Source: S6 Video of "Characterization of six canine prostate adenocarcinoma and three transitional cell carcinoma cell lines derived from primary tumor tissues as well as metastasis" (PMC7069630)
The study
The authors profile nine cell lines from dogs with prostate or urinary bladder carcinoma, comparing them with the original tumour tissue where available and testing marker expression, growth and drug responses.

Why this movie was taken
It is one of nine movies, one per line, recording morphology and growth behaviour in ordinary culture. The line here is Metadcarc1511.3, derived from a sublumbar lymph node metastasis of a canine prostate adenocarcinoma. Cells were untreated, seeded at 7,500 per well in a 96-well plate, and kept under heat, humidity and CO2 control. The images are label-free greyscale transmitted light at 100x magnification, a single field at one position; there are no fluorescent markers. One picture was taken every 15 min for a nominal 72 h; the printed clock (days:hours:min:s) runs from 0 to about 2 d 21 h 15 min. Many frames in the file are duplicates. Scale bar 100 µm.

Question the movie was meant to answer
What do these cells look like, and how do they attach, spread, move, divide and arrange themselves over about three days in culture?

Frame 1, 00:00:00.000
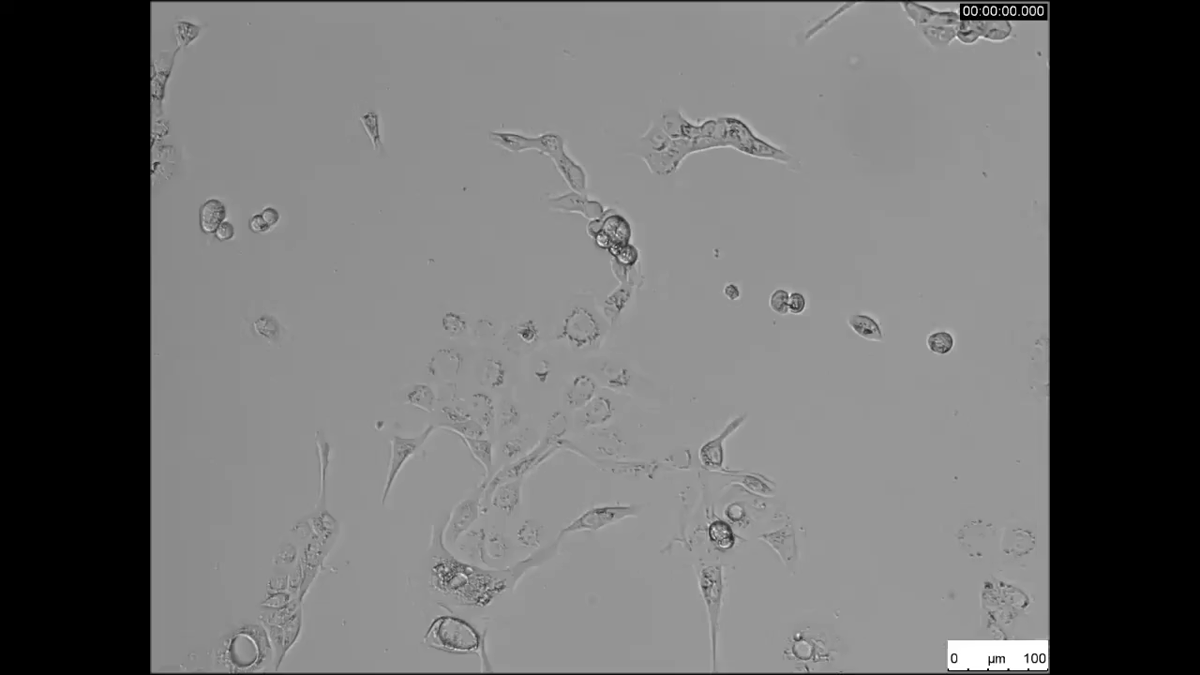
These are carcinoma cells from a dog whose prostate adenocarcinoma had spread to a sublumbar lymph node, growing untreated on plastic. An epithelial tumour cell of this kind normally grips the substrate through integrin adhesions, pushes out an actin-driven lamella to spread, and holds its neighbours through cadherin junctions. To divide, it loosens its grip and rounds up. The movie asks how this line balances adhesion, migration, cell-cell cohesion and proliferation over about three days.

The clock's zero is not the moment of seeding in biological terms, because many cells have already attached and spread. The population is mixed. In the central island, cells lie so flat that their edges almost vanish, and mainly a ring of granules, probably organelles around the nucleus, marks each one. Other cells are spindle-shaped or pull long, tapering processes between neighbours, and curved, taut margins suggest that the group is under contractile tension. Several large cells contain big vacuole-like spaces, possibly vacuoles or engulfed cells.

Thick, refractile round cells, single or in pairs and clumps, are weakly attached, mitotic or dying; one frame cannot separate these. Much of the substrate is bare, leaving room to migrate and multiply.

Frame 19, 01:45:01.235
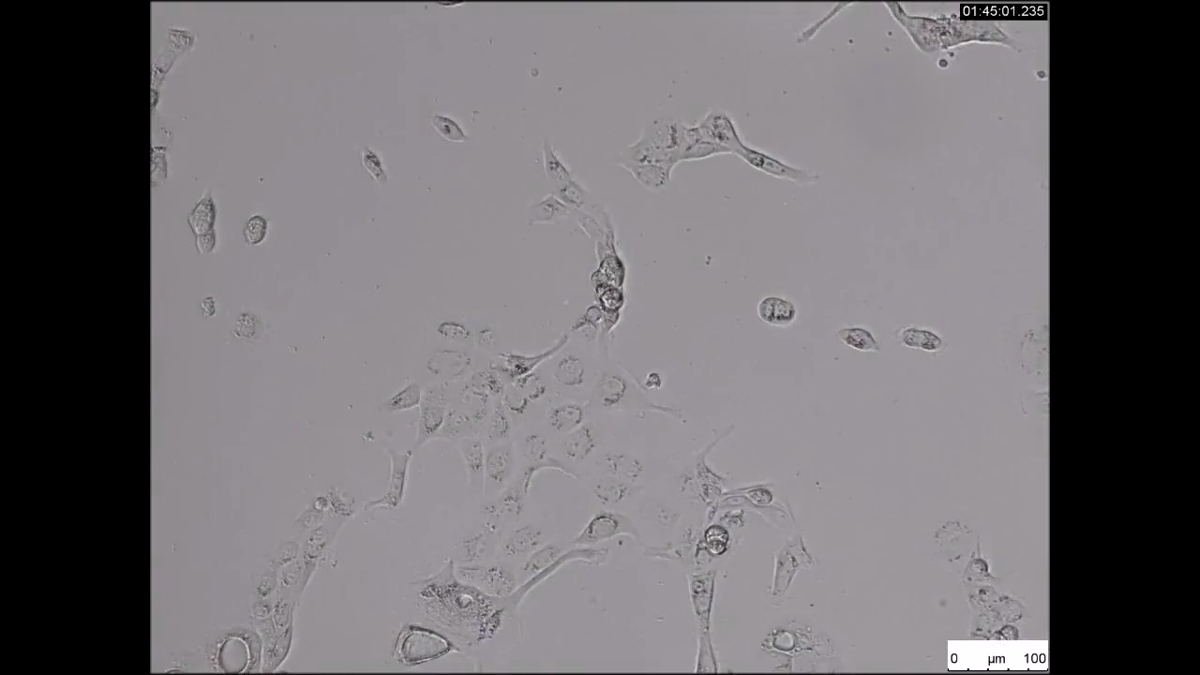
The culture is dividing and remodelling its contacts within a couple of hours. Just right of the island, an attached cell withdraws its long process and rounds up within 15–30 min. By 45 min it has become two touching round cells, which are flattening again at 1:45. This sequence fits mitosis: the cell loosens its adhesions, a stiff actomyosin cortex rounds it, and its daughters re-spread. At least some of the round cells are therefore mitotic. Rounding alone is not proof, however. A lone cell beyond the upper strand rounds at 30 min and again at 1:00, returning each time to a single spindle, so it was probably only loosening its grip. The second spindle cell near it is the end cell of the strand, whose tether breaks between 1:15 and 1:30.

Two free doublets pull into compact ovals, and the clump at the top right edge flattens, so adhesion is winning, probably through cadherins and integrins. At the island's upper edge, a compact cell sends a process toward the rounded cluster, nearly closing the gap. Along the lower edge, taut strands retract as flat cells occupy the bare bay, suggesting that lamellar spreading there outpaces contractile tension.

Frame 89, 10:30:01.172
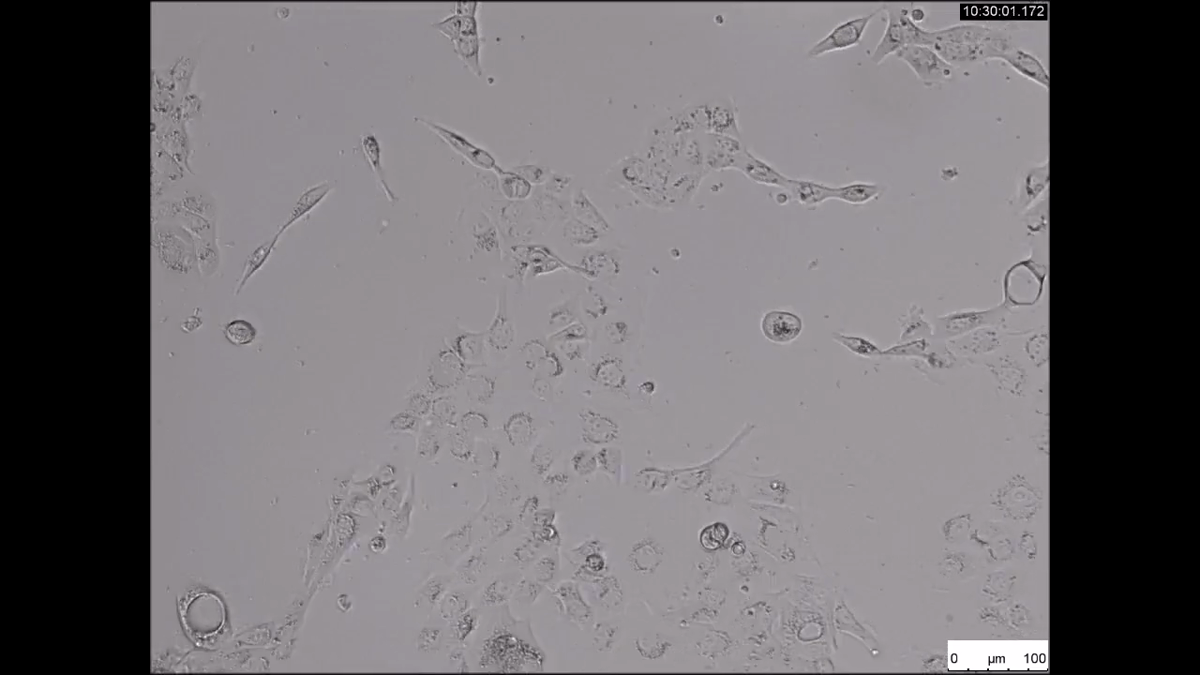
The culture is shifting from loose strands and clumps toward a broad, flat sheet, driven by spreading and by a wave of division. Between about 6:30 and 8:45, at least six cells in the island and upper group round into spheres, become touching doublets within an hour or so and flatten again, as expected for mitosis. One is the spindle cell at the upper group's outer tip, round at 7:00, a doublet at 7:30 and part of a chain by 9:00. The taut, arched strand between the upper group and the main island loses its upper anchor at about 6:30 and curls back, and by 10:30 flat cells occupy most of that corridor and the lower bay. Contractile bridges thus seem to give way to lamellar spreading, probably through Rac-driven actin growth and new integrin adhesions.

The free oval on bare plastic, a doublet at the start, stays compact throughout. A faint midline and two granule clusters suggest two sister cells gripping each other more firmly than the plastic, though one binucleate cell is possible. A rounded body at the island's lower right also stays round, too long for ordinary mitosis; arrest, failed attachment or a cell-in-cell structure is likelier.

Farther right, a free round cell and a spindle cell each divide by 4:30, and their products form a chain that reaches the cells beside a newly arrived vacuolated cell.

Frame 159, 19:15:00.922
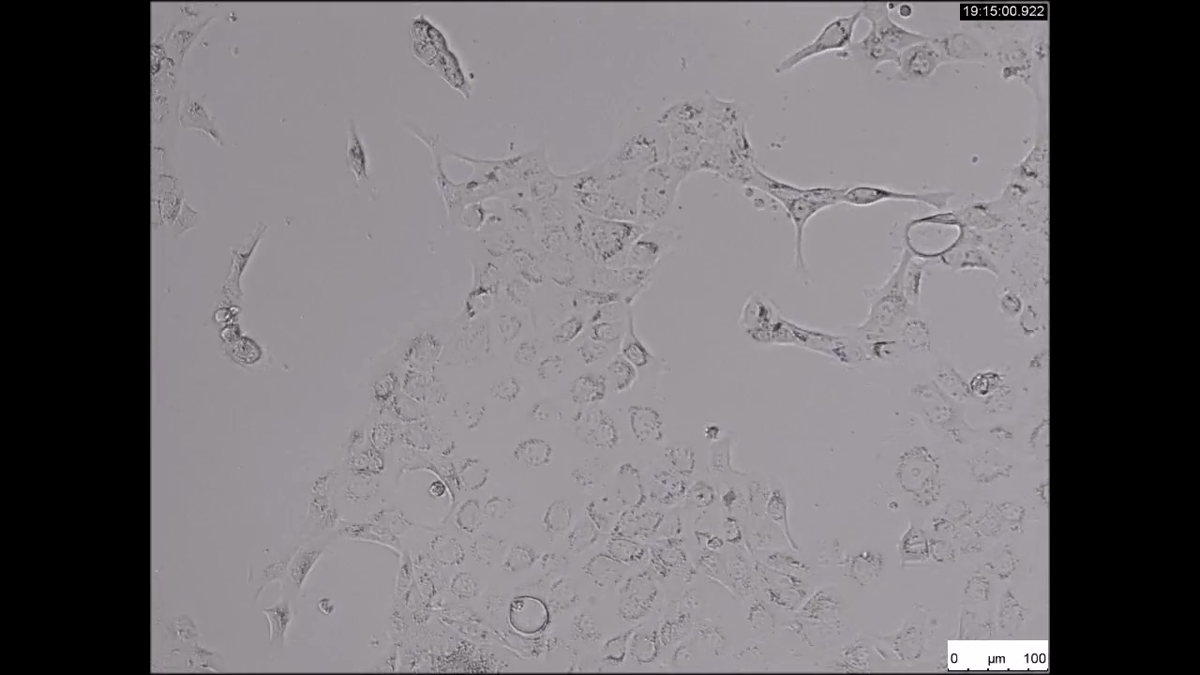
The separate groups are coalescing into one continuous sheet, so cohesion now dominates over dispersal. By 14:45 the upper group touches the main island, and by 19:15 flat cells fill the junction, probably through lamellae meeting and cadherin contacts sealing. Farther right, the upper group's contractile strand has reached, or almost reached, the vacuolated cell advancing from the opposite side.

The free oval proves to be alive and cycling although it has barely spread for over 13 h. It is one smooth body at 13:15, two separate spheres by 13:45 and a chain of about four lobes by 14:00–14:15. The simplest reading is that two sister cells, held together as the oval, rounded up and divided almost in step; multipolar cleavage of one binucleate cell is less likely, since two whole spheres come first. By 14:45 the products have pulled back into one compact body, so cell-cell adhesion again beats adhesion to plastic. It spreads into an elongated chain at about 16:30, just after a motile pair touches it. Contact may have helped, but ordinary re-spreading after division could explain the timing.

A large vacuole-like space forms inside the island, roughly doubling in diameter to about 40 µm between 12:00 and 17:45. Fluid filling of an intracellular lumen or vacuole, perhaps reflecting glandular secretion, fits this gradual growth better than engulfment of a cell; a lumen between cells remains possible.

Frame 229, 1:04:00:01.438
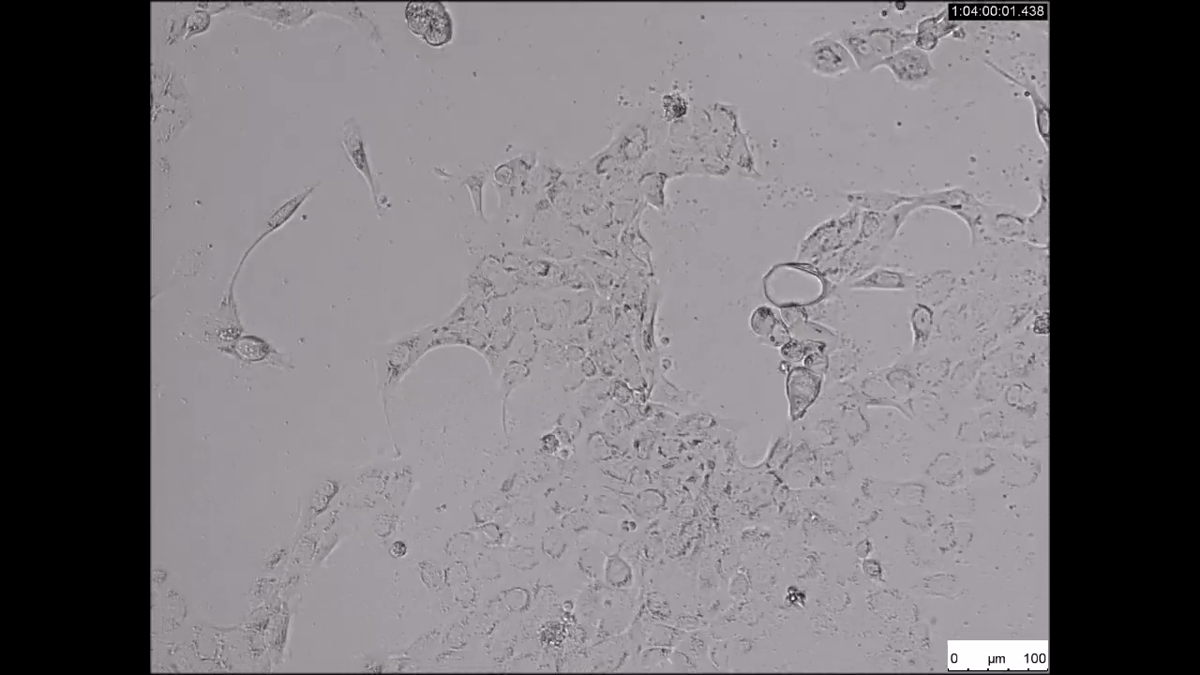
The culture is now joining and tearing at once, so adhesion and contraction are competing rather than cohesion simply winning. The upper group's strand links with the vacuolated cell by 22:00, holds until about 25:30, then thins to a fibre and has parted by 26:30. Both ends draw back, and the vacuolated cell ends up beside the former chain, which has shortened into a tight, refractile cluster. Actomyosin pulling harder than the substrate adhesions hold would explain this. The vacuole changes from oval to angular to round, as a deformable, fluid-filled space would under changing tension.

Holes can start from single cells. Inside the island, a flat cell shrinks within 15–30 min to a star held by retraction fibres at 21:15, exposing bare plastic. A second hole opens beside another retracting cell by 22:15, yet neighbours have largely refilled both by 24:00. The lower-left gap instead widens until its bordering strand fails, leaving an arched margin with trailing retraction fibres. Meanwhile, flat cells from the island and right-hand sheet meet below the bay.

Division continues in the sheet: one cell rounds at 26:00, is a doublet at 26:15 and flattens as two by 26:45. An isolated spindle cell, by contrast, stays spherical from 24:30 to 25:30 and re-spreads as a single cell. Loss of adhesion can round non-dividing cells too (PMC10165398), and abortive mitosis is also possible. A dark, granular body with debris appears on the upper group at 27:45, probably a dying cell.

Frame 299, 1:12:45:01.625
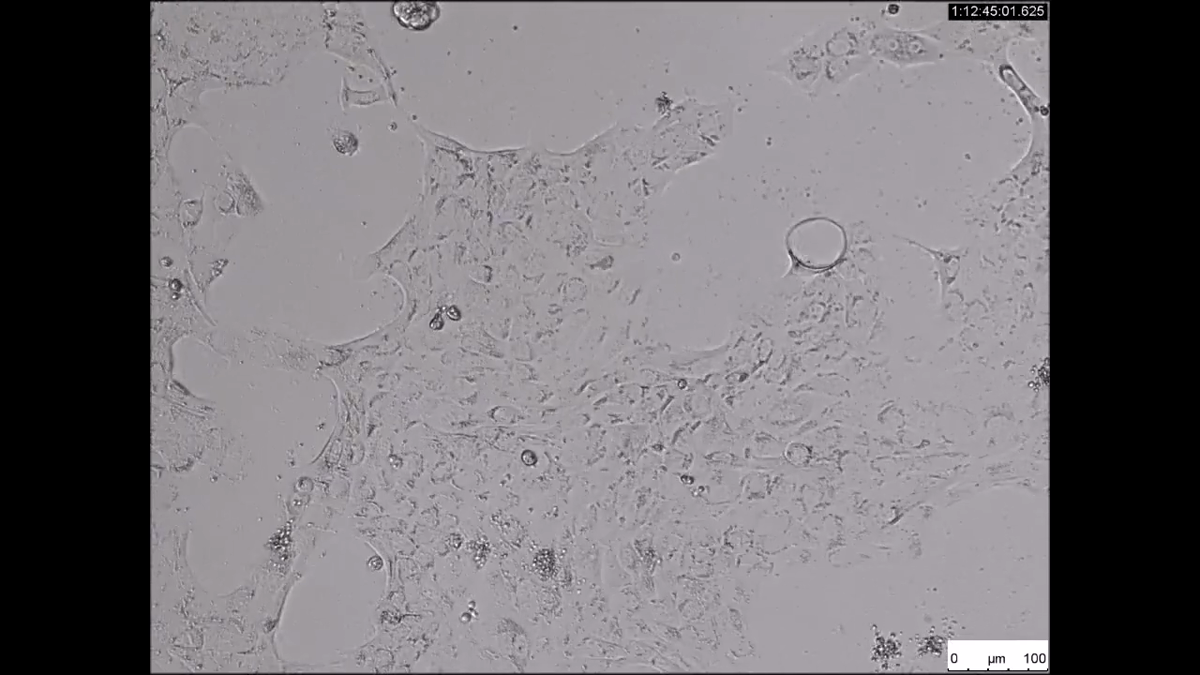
The culture is consolidating into a broad sheet whose contractile tension still opens holes in it. Along the lower left, a strand bridges the island and neighbouring group by 29:30. Flat cells then fill the space behind it over several hours, so this bridge precedes infilling rather than tearing. The tight cluster beneath the vacuolated cell also largely flattens by 30:45, showing that its contraction was reversible.

From about 33:45, fine aligned streaks cross the central sheet, probably stretched cells or tensioned actin bundles. Meanwhile an arch at the upper right gives way and bare substrate opens at the lower right, where cells previously lay. Retraction fits better than death alone, although more dark, granular bodies in the lower sheet suggest cell death.

The vacuole persists and looks wider at the end than when similarly round at 29:30. Continued fluid accumulation is likely, but flattening could also widen it.

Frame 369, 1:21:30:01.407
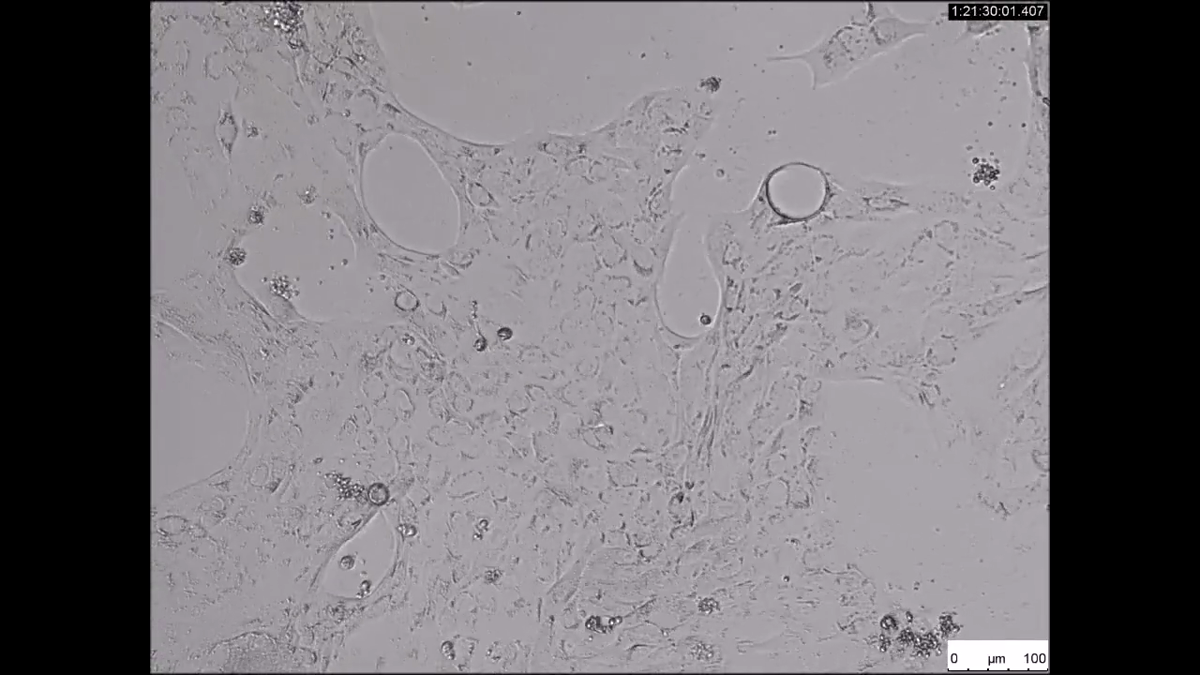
The sheet keeps closing old gaps while its own tension opens new ones, so the culture is remodelling rather than settling into a stable monolayer. Along the left, flat cells fill the bays and join the groups by about 42:30. At about 43:00, one flat cell in this newly joined area balls up within 15–30 min and a neighbour draws back, baring a small patch between them. That opening becomes a smooth-rimmed oval by 44:30 and is large by 45:30. The start fits one or two cells losing their grip, and the later growth fits contractile neighbours pulling the rim outward, with no visible local death.

At the lower right, the margin becomes a sharp arch by 41:00, then blurs by 45:30 as thin cells probably creep back over the bare substrate. The streaks become a dense diagonal band by 41:00–42:30, then steeper and looser, so tension in the sheet has probably reoriented.

The vacuole deforms and rounds up again, widening slightly from about 54 to 60 µm by 39:30 and then holding that size. Slow filling that levels off could explain this, as could flattening followed by a stable shape. The dark pair beside the left bay stays round throughout, too long for ordinary mitosis; it is probably dying or dead.

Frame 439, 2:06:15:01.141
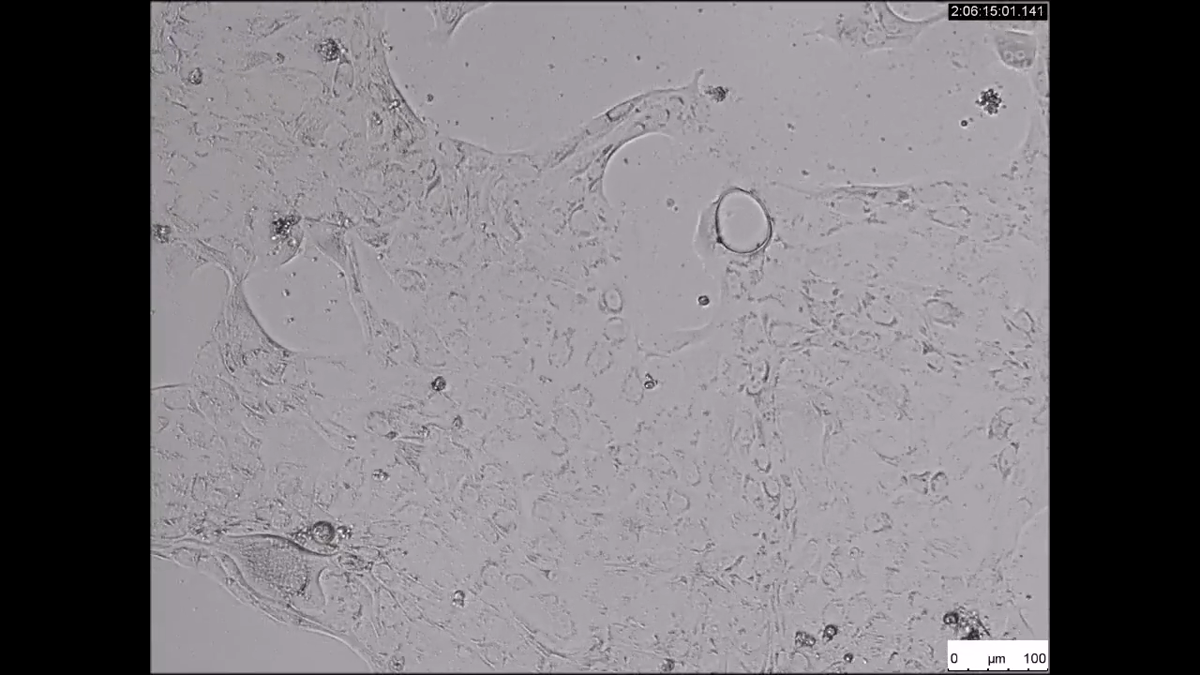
The sheet is repairing holes by spreading while tension reopens others, so a gap here is usually reversible. The large oval opening shrinks after 47:00 and is closed by 51:15; closure without a visible burst of division suggests that border cells crawl in, though division could contribute. At the lower right, flat cells likewise reoccupy the bare area by about 49:45 and hold it.

By contrast, the gap beside the vacuolated cell widens sharply after about 51:15, stretching the island's upper edge into a thin arched arm, as actomyosin pulling against anchored ends would do. The left hole narrows until 51:15, then enlarges again. At the lower left, the margin retracts and a very large, granule-filled cell becomes compact and thick, probably squeezed by neighbouring tension; its contents cannot be identified.

Dark, rounded bodies drift with the sheet without spreading, fitting dead or dying cells carried passively. The vacuole keeps deforming but holds its size at close to 60 µm.

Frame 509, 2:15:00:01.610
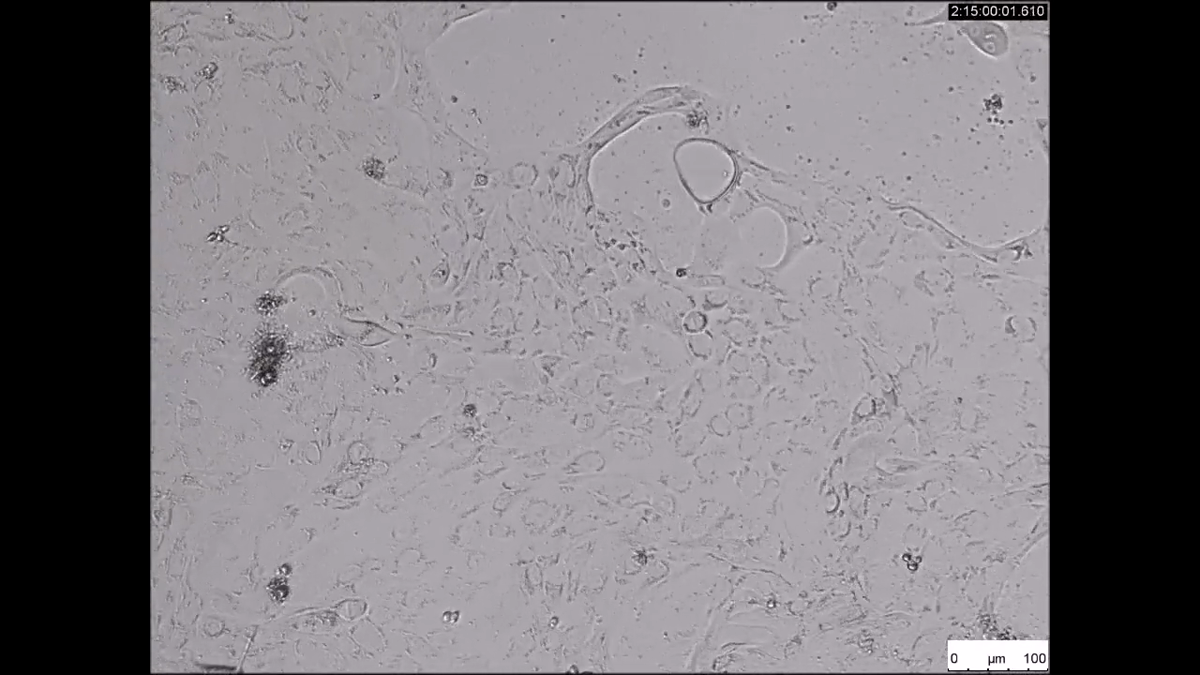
Cell death becomes conspicuous while the surviving sheet keeps trying to repair itself. A large, flat cell at the edge of the left hole gathers into a granular mass by 57:30 and has rounded up, trailing retraction fibres, by 58:30. From about 59:00 it sheds small bodies, and by 59:45 it is a dark cluster, as expected for apoptotic blebbing, with later membrane rupture possible. The smooth round cell beside the granule-filled giant breaks up abruptly between 59:15 and 59:30, so it was probably intact, if not healthy, until then. Flat neighbours spread into the left hole after 57:00 and it is nearly closed by 60:00–61:15. A smooth rim remains beside an older dead cluster, however, and the hole is widening again by 63:00, so repair there is incomplete.

The lower-left margin advances and the giant cell leaves the field, still compact, probably carried or pulled along by the moving sheet.

Beside the vacuolated cell, the gap widens until about 60:00, then cells refill its lower part. A fine link to the arched arm appears, and by 63:00 the vacuolated cell lies close to the arm's tip, its vacuole drawn into a teardrop. Contraction along a new contact could explain both changes.

